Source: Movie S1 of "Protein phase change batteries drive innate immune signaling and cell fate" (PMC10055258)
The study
The authors ask how death fold domains, protein modules that can self-assemble, contribute to signalling in innate immunity and cell death. In human HEK293T cells they put the start of apoptosome assembly under blue-light control and compare different versions of it.

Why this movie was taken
It shows the version with the normal APAF1 and CASP9 pairing. Top panel (magenta): opto-APAF1, the APAF1 CARD domain fused to miRFP670nano and the blue-light-responsive oligomerising protein Cry2. Bottom panel (orange): CASP9-mScarlet-I, full-length caspase-9, doxycycline-induced. Both panels show the same field. Cells received one minute of 488 nm light, then were followed without it. Live spinning-disk confocal imaging, 60x objective. The printed clock runs from -1.0 to 22.0 min over 33 frames; exactly where the light pulse falls on this clock is not stated. Scale bar 10 µm.

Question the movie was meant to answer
How are opto-APAF1 and CASP9 distributed in the cells before, during and after a one-minute blue light stimulus, and does any change last?

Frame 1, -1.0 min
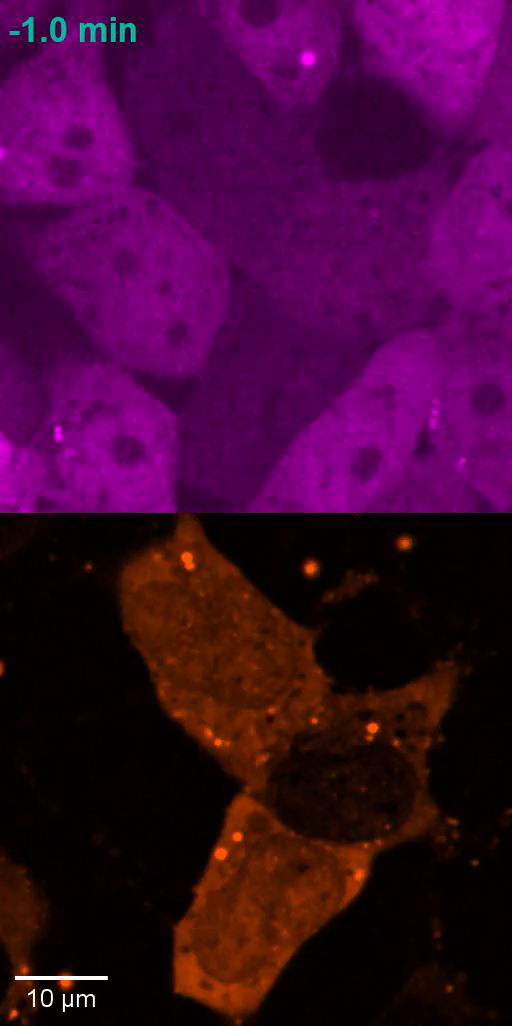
In these human cells, the apoptosome's starting step has been placed under light control. Normally, cytochrome c released from mitochondria makes APAF1 assemble into a seven-spoked wheel. Its CARD domains then gather caspase-9 through CARD-CARD contacts, and the crowded caspase-9 becomes active and cleaves executioner caspases. Here opto-APAF1 keeps only the CARD, and Cry2 clustering under blue light stands in for cytochrome c. Cry2 oligomers are known to fall apart within minutes in the dark, so the experiment asks whether CARD assemblies and recruited caspase-9 disperse with them or outlast the trigger.

At -1.0 min opto-APAF1 is largely soluble: it fills cytoplasm and nucleus smoothly and is excluded from nucleoli, with only a few isolated bright spots. Three neighbouring cells clearly express CASP9-mScarlet-I, also mostly diffuse, and part of a fourth with a weaker signal shows at the edge of the field. In one of the three it is strongly depleted from the nucleus, to roughly 30% of the cytoplasmic level; in the other two it enters the nucleus more readily. These three carry less opto-APAF1 than most of their neighbours, so they have a modest supply of seeding protein. Round CASP9 puncta already exist, almost all without opto-APAF1 partners; they are probably lysosomes or other vesicles holding mScarlet-I, though small pre-formed aggregates cannot be excluded. They must be discounted when judging the response to light.

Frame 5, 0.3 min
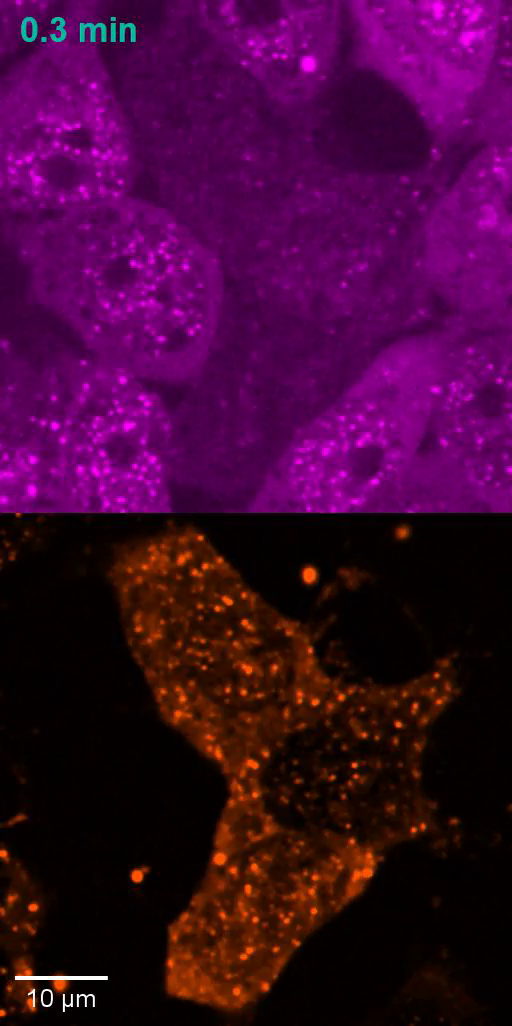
Opto-APAF1 switches from soluble to clustered within about 20 seconds, and CASP9 joins almost at once. Both proteins are still mostly diffuse at 0.0 min, faintly speckled at 0.1 min, and gathered into many brighter foci by 0.3 min, so blue light is probably on from about 0.0 min. This speed fits photoactivated Cry2 oligomerising and crowding the attached CARDs, which then capture CASP9 by CARD-CARD binding.

Neighbours without detectable CASP9-mScarlet-I also cluster opto-APAF1, so seeding does not need the tagged caspase. Their foci are mainly nuclear, around nucleoli, while much of the cytoplasm stays smooth. In the CASP9-expressing cells, CASP9 foci fill both compartments, even the CASP9-poor nucleus, as the diffuse pool dims. The modest opto-APAF1 there is evidently enough; whether CASP9 also recruits more CASP9 cannot be told yet. The cells show no blebbing or collapse, so clustering precedes any visible death.

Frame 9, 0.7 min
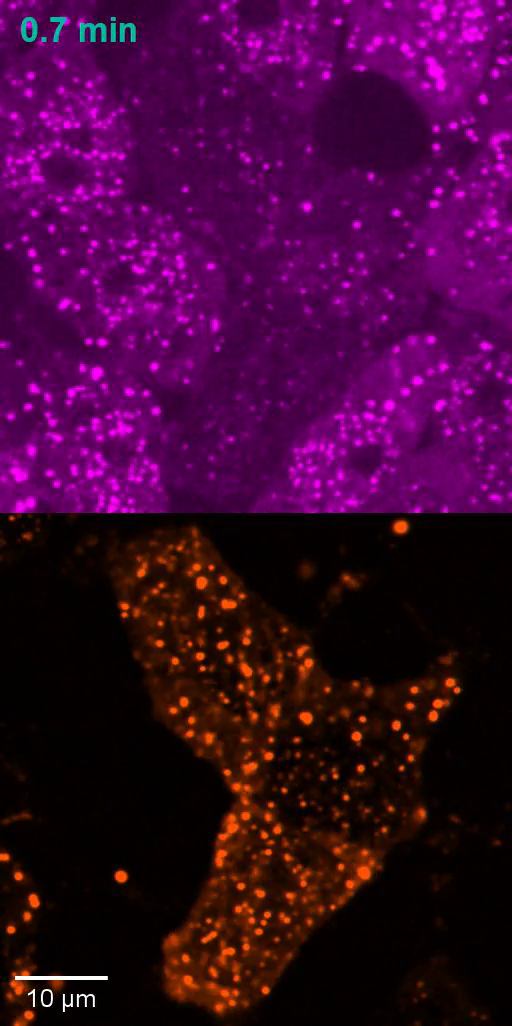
The clusters are now coarsening: soluble opto-APAF1 and CASP9 keep draining into foci, which become larger, rounder and more distinct as the haze between them dims. The clearest larger CASP9 foci in the cytoplasm have opto-APAF1 partners at matching positions, which supports co-assembly through the CARDs. Foci probably grow both by capturing soluble protein and by colliding and sticking; some touch or look paired, but they move too far between frames to prove fusion.

Neighbours without detectable CASP9-mScarlet-I now build foci in the cytoplasm too, so the earlier nuclear bias was largely a head start, although one neighbour still has smooth patches. Foci in nuclei stay smaller and denser than many in the cytoplasm, including in the CASP9-poor nucleus; chromatin probably restricts their movement and merging, and there CASP9 supply is low as well.

If light came on near 0.0 min, it is still on, so persistence remains untested. No cell is blebbing or collapsing.

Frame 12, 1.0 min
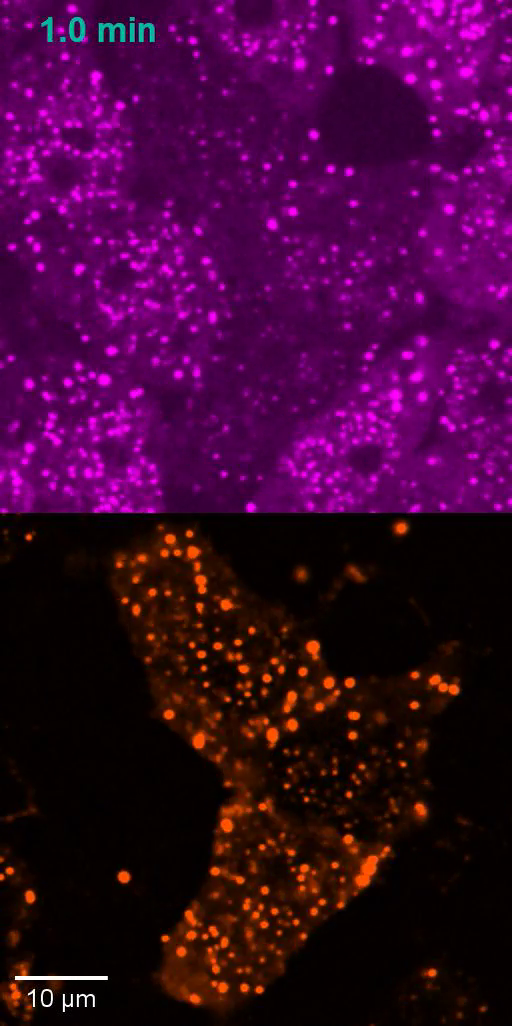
Assembly is continuing at a slower pace, mainly by coarsening. In the CASP9-expressing cells the diffuse CASP9 pool dims further while cytoplasmic foci become larger and more widely spaced. Several of the largest, around the CASP9-poor nucleus and along the border with the cell above, still coincide with opto-APAF1 foci. Inside that nucleus, foci remain small and crowded, consistent with limited supply and restricted movement.

The proportions differ between cells. In the lower CASP9 cell, opto-APAF1 foci are faint although CASP9 foci are bright. CASP9 adding to CASP9 could explain this, but so could its higher expression, different detection sensitivity or older puncta. A lumpy CASP9 group at that cell's edge has no obvious opto-APAF1 partner and its members come and go, so it is poor evidence for fusion.

If light began near 0.0 min, the pulse is ending about now, making this the baseline for testing persistence. Cell outlines remain intact, without blebbing.

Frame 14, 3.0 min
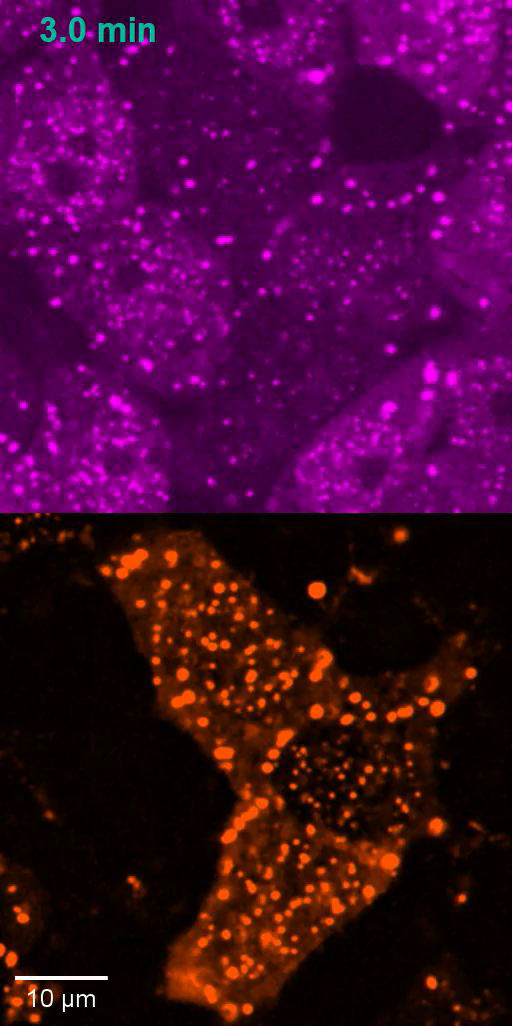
Opto-APAF1 is beginning to return to solution. In neighbours without detectable CASP9-mScarlet-I, foci are still crisp at 2.0 min, but by 3.0 min many, especially in nuclei, are smaller and fainter against a brighter haze. If light ended near 1.0 min, this fits Cry2 starting to revert in the dark, leaving CARDs no longer held together. When the loss began is uncertain: the foci have moved so little between 1.0 and 2.0 min that the two frames may lie only seconds apart.

In the CASP9-expressing cells the two proteins remain together. CASP9 foci stay numerous, and most of the clear ones still carry opto-APAF1, both in the cytoplasm and inside the CASP9-poor nucleus. CASP9 may therefore be slowing loss from shared assemblies, although some large foci also survive in neighbours. Along one edge of the lower CASP9 cell, foci lie in a beaded row without forming one round body, which suggests sticking or slow fusion.

CASP9 foci and haze both look brighter than a minute earlier, but the CASP9 signal rises by about half even where there are no cells, so the recording settings probably changed. Growth of the foci, release of CASP9 and contact between beads cannot be judged across this step. The CASP9 cells show no blebbing.

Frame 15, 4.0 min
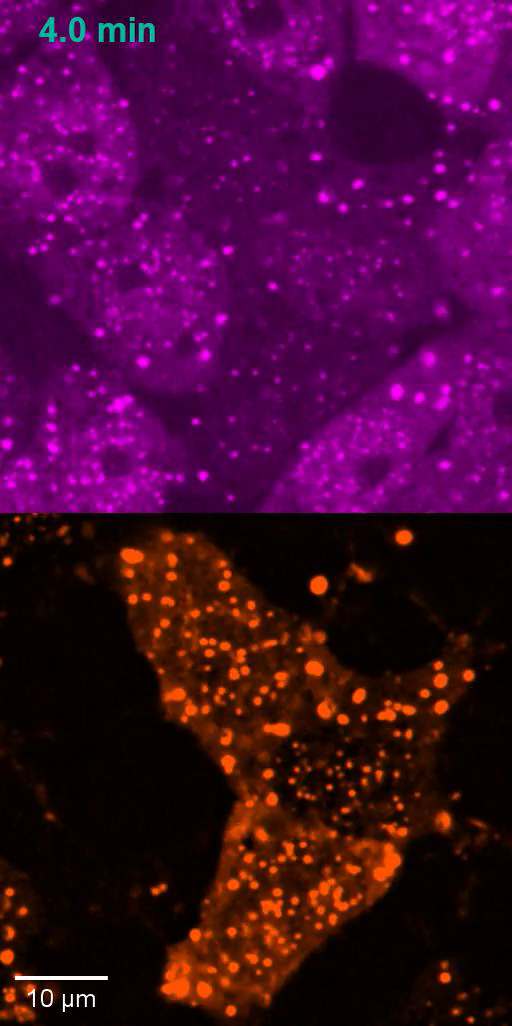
Opto-APAF1 continues to disassemble in the neighbours without detectable CASP9-mScarlet-I. Their nuclei grow smoother as small foci fade into a brighter soluble pool, which fits continued Cry2 reversion in the dark and argues against simple bleaching. Larger cytoplasmic foci outlast the small ones, perhaps because they hold more protein to lose.

CASP9 stays assembled, but not yet without its seed. Inside the CASP9-poor nucleus, opto-APAF1 foci become less distinct while CASP9 foci remain sharp, yet the CASP9 foci there keep about 70% of the opto-APAF1 contrast they had at 2.0 min. The seed is therefore leaving gradually, and CASP9 may still be held by what remains. Larger foci just outside this nucleus keep both proteins.

In the cytoplasm, CASP9 foci gather into lumpy, curved or branched groups, including one at the lower cell's corner. They seem to stick without rounding, so may be gel-like or solid. The beaded row seen a minute earlier is no longer visible, so it does not establish lasting adhesion. No cell is blebbing.

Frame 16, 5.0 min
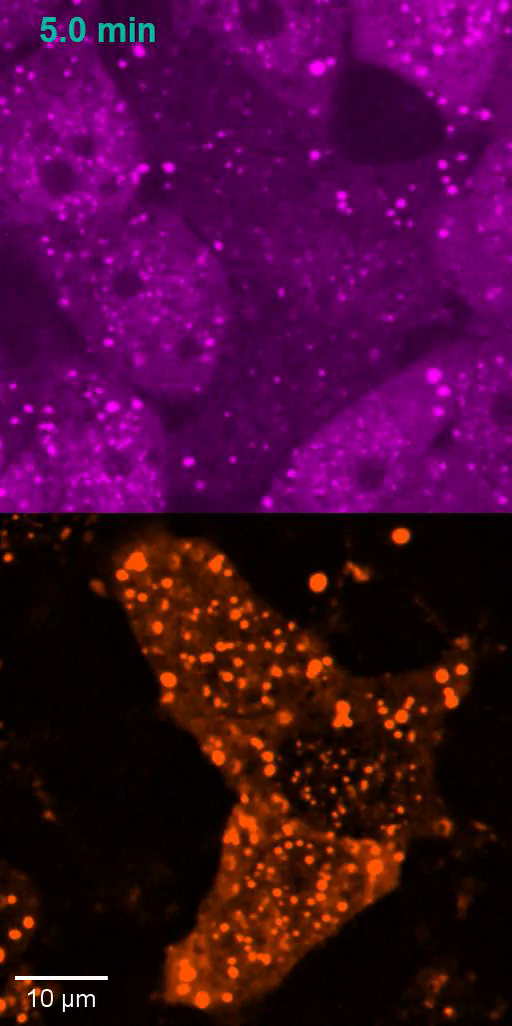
Opto-APAF1 keeps losing its clusters, and it leaves faster than CASP9. In neighbours without detectable CASP9-mScarlet-I, nuclear foci fade further into a smooth soluble pool and mainly larger cytoplasmic foci remain, consistent with continuing Cry2 reversion. In the lower CASP9 cell the opto-APAF1 foci are now weak, yet CASP9 foci are still numerous. On average those foci keep roughly half of the seed contrast they had at 3.0 min, so they are thinning co-assemblies, and the movie does not show CASP9 holding itself together without seed.

The largest foci around the CASP9-poor nucleus still contain both proteins. Just outside it, round foci have come together into a three-lobed group that opto-APAF1 also marks, suggesting that co-assemblies stick and merge slowly at most. Other groups are less stable in view: the lower cell's curved cluster is gone, and its lumpy corner mass has given way to a rounder body with a thin extension. Rearrangement or movement through focus could explain this, so a solid material state remains tentative. No cell is blebbing.

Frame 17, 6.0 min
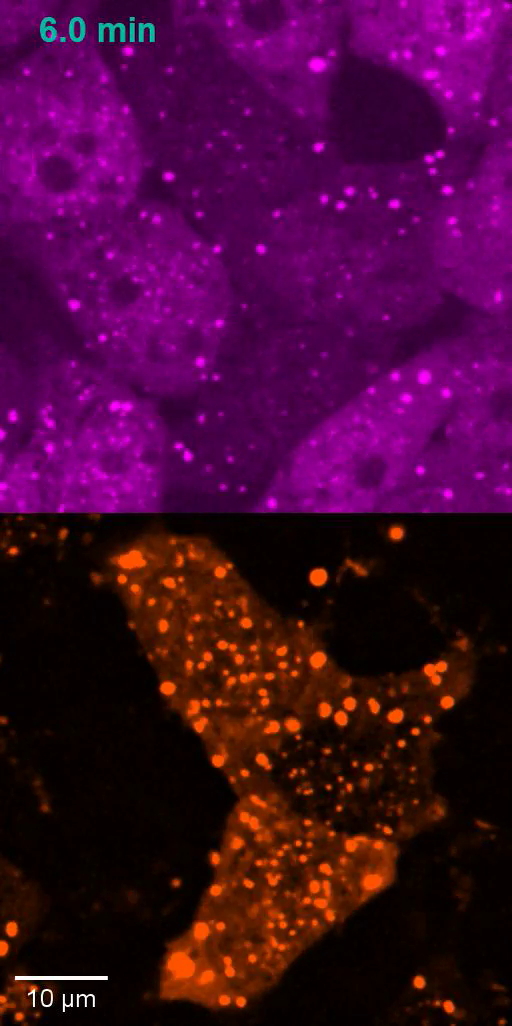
Opto-APAF1 loss is well advanced in the CASP9-poor nucleus: its opto-APAF1 signal has gone more than half way back to smooth, while many small CASP9 foci remain there. These foci still hold seed, at about 40% of the contrast they had at 2.0 min, so CASP9 is lagging behind its seed, not yet standing without it. CASP9 itself has started to leave: in all three cells the small foci are somewhat fainter than at 3.0 to 5.0 min, and in the upper and lower cells their surroundings have tended to brighten since then. Just outside the CASP9-poor nucleus, a row of large round foci still holds both proteins at matching positions, so seed loss is slower where the co-assemblies are larger.

The three-lobed group is no longer recognisable, and mostly separate round foci occupy that area; it cannot support lasting sticking, though focus movement could also explain the change.

Neighbouring nuclei continue to smooth. Some surviving opto-APAF1 spots outside the three CASP9 cells coincide with CASP9 puncta. At the edge of the field these belong to the weaker CASP9-expressing cell, where large foci hold both proteins, so they are probably co-assemblies of the same kind. Isolated ones elsewhere may be vesicles fluorescing in both channels. No cell is blebbing.

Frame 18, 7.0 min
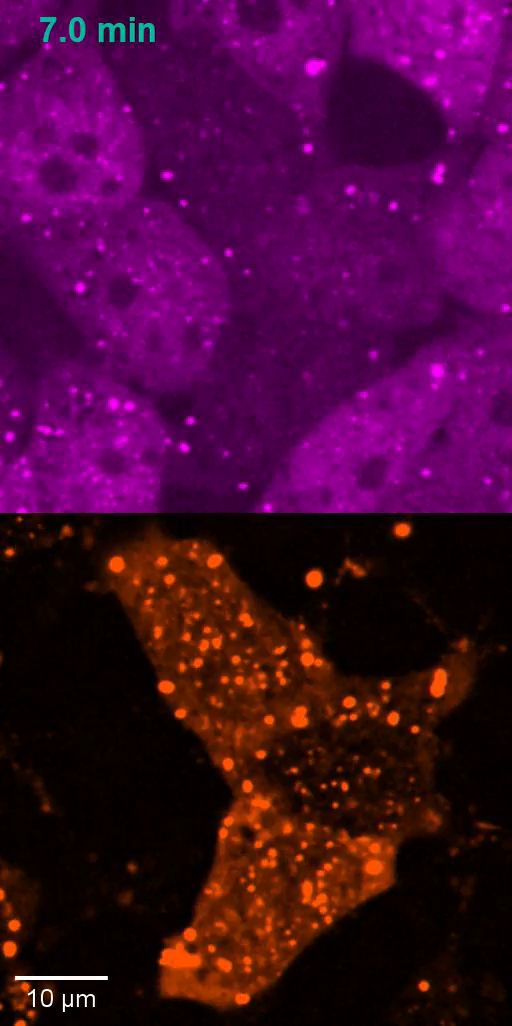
Both proteins are now returning to solution, opto-APAF1 ahead of CASP9. In the upper and lower CASP9 cells seed foci are sparse and faint against a nearly smooth pool. CASP9 foci are still numerous, but over the last few minutes they have lost contrast, by a quarter to two fifths since 3.0 min, while the diffuse CASP9 around them has brightened. This gradual exchange in both cells fits protein leaving the assemblies. In the CASP9-poor nucleus, small CASP9 foci persist over a weakly speckled seed signal. On average opto-APAF1 is still enriched at CASP9 foci in all three cells, so residual seed, slow CARD release or both could be delaying CASP9.

Fewer large foci are visible just outside that nucleus, but several that remain still carry both proteins, and a large lobed CASP9 body at the nucleus's upper border holds a faint opto-APAF1 cluster. At that cell's far edge, a tight trio has given way to one elongated, lobed body, also marked by opto-APAF1. This fits sticking with incomplete rounding, but a single step could equally be rearrangement or movement through focus.

No cell is blebbing or collapsing, so CASP9 assembly has not yet produced visible death.

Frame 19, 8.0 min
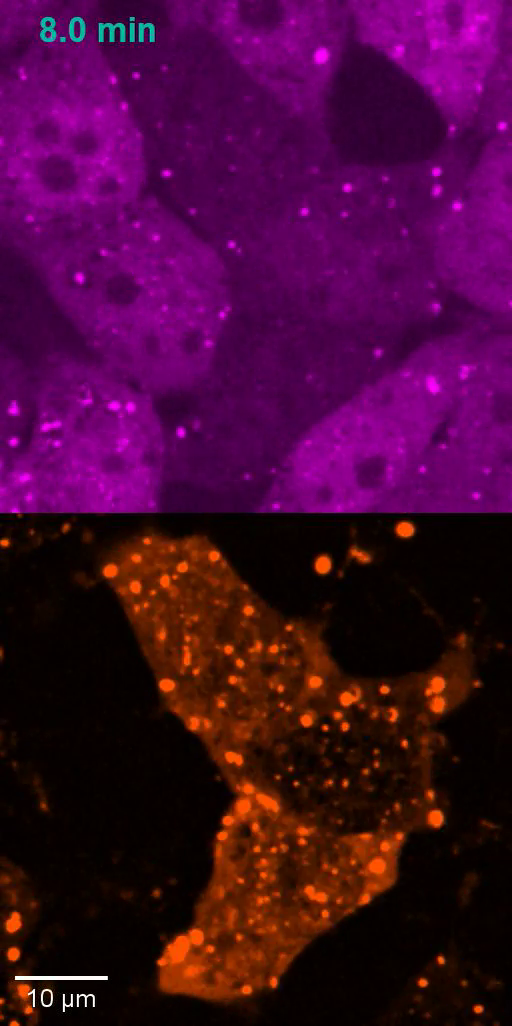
Opto-APAF1 keeps returning to solution and CASP9 follows more slowly. The neighbours' nuclei are smoother still, with clean nucleoli and few faint specks, and the seed signal across the CASP9-poor nucleus is almost even. CASP9 foci remain inside it, but fewer and fainter than before: about 15 can be picked out where there were about 25 at 3.0 to 6.0 min. Cry2 reversion therefore seems nearly complete in nuclei, and CASP9 is coming apart behind it, with only a trace of opto-APAF1 left at the surviving foci.

Seed retention follows focus brightness and size. Opto-APAF1 is now detectable mainly at the brightest third of the cytoplasmic CASP9 foci, including large ones along the edges of the three cells and one newly in view at the corner of the CASP9-poor cell; medium foci that held it at 3.0 to 6.0 min have lost almost all of it. Larger bodies may trap seed, or simply hold enough to detect.

The lobed body at that cell's far edge is now two separate round foci, both seed-positive, so it was contact or overlap, not fusion. The upper cell shows fewer and fainter foci in a brighter haze, consistent with continuing release of CASP9. No cell is blebbing.

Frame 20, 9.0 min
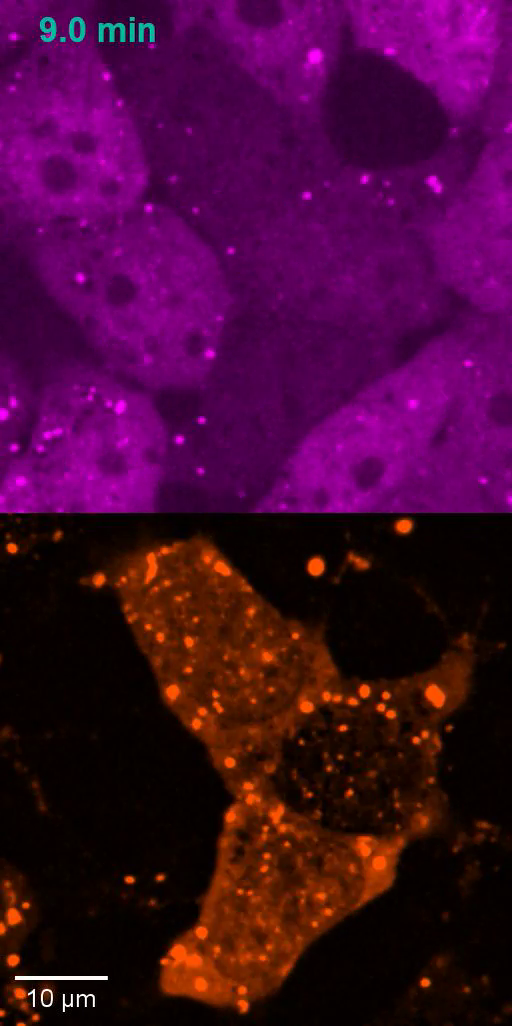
CASP9 is now clearly dissolving behind its seed. Opto-APAF1 is soluble across almost all of the three CASP9 cells, and CASP9 foci have lost about half of their contrast since 3.0 min in the upper and lower cells, where the nuclei are becoming smooth enough for their outlines to emerge. The haze of soluble CASP9 there has grown over the same minutes, as expected if protein is leaving the assemblies. Foci survive best inside the CASP9-poor nucleus, where they are small, fainter than before and still sharp against a dark background. Neighbouring nuclei have lost most of their remaining specks.

Seed still survives in larger peripheral bodies. Several in the row bordering the CASP9-poor nucleus carry both proteins, and at the lower cell's corner three separate opto-APAF1 foci match CASP9 bodies, so at least part of that mass is co-assembly, not just pre-existing puncta. Near the upper cell's tip some bright CASP9 bodies carry opto-APAF1 and others do not, so co-assemblies and vesicles probably lie side by side there.

The two seed-positive foci at the CASP9-poor cell's far edge touch again, showing repeated contact or overlap without lasting fusion. No cell is blebbing.

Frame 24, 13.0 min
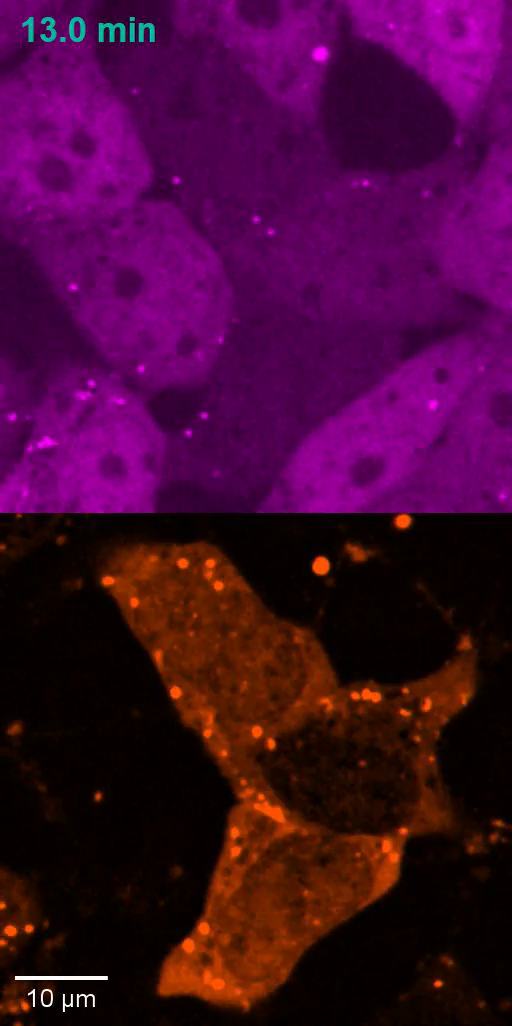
CASP9 dispersal is now nearly complete for the small foci. In all three CASP9 cells they thin out further from 10.0 min and are mostly gone by 12.0 to 13.0 min. The CASP9-poor nucleus, where foci had lasted longest, changes from sharp specks to faint, fairly even haze, and the other two nuclei become smooth with clear outlines. This steady loss in all three cells fits CASP9 returning to solution better than a focus shift.

CASP9 therefore delays behind its seed by a few minutes but does not keep itself assembled. Slow CARD release or the last remnants of seed could cause the delay. In the native apoptosome, caspase-9 that has cleaved itself binds poorly, which has been proposed to switch the complex off (PMC7493894); such processing could also loosen these foci, but nothing here tests that.

The survivors are mainly larger foci in the cytoplasm. Several, including a pair beside the CASP9-poor nucleus and part of the row along its border, still hold opto-APAF1, so retained seed may stabilise them. Others, at the upper cell's tip and where the three cells meet, lack a clear partner and may be vesicles. No cell is blebbing.

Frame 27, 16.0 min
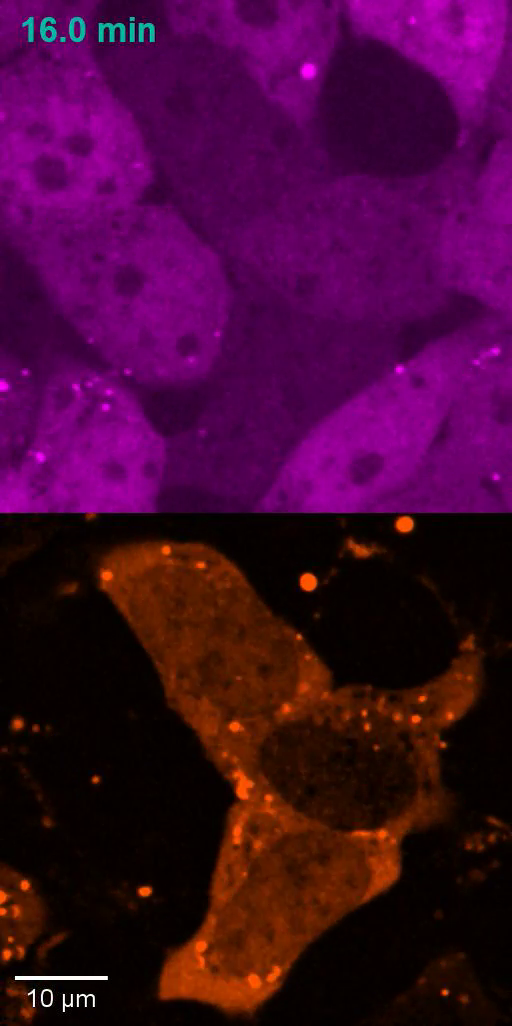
The last clear light-induced co-assemblies dissolve between 15.0 and 16.0 min. In the three CASP9 cells, opto-APAF1 still marks several large foci from 13.0 to 15.0 min, including one member of the pair beside the CASP9-poor nucleus, which stays bright in both channels at 15.0 min. At 16.0 min the opto-APAF1 signal is almost smooth, with a few faint specks in the cytoplasm, and the pair is no longer recognisable. Large size and CASP9 partnership therefore delayed seed release without preventing it, probably because larger bodies had more protein to shed. A single one-minute step could include movement out of focus, but the seed signal at the brightest CASP9 puncta falls by about half across it.

CASP9 has returned largely to the soluble pool: all three nuclei are almost even, and cytoplasmic foci are fewer and mostly smaller. Many remaining puncta, including most of a lumpy group where the three cells meet, lack clear seed partners. They resemble the puncta present before light, so many are probably vesicles; a few lasting CASP9 assemblies cannot be excluded.

The cells keep their shape, without blebbing.

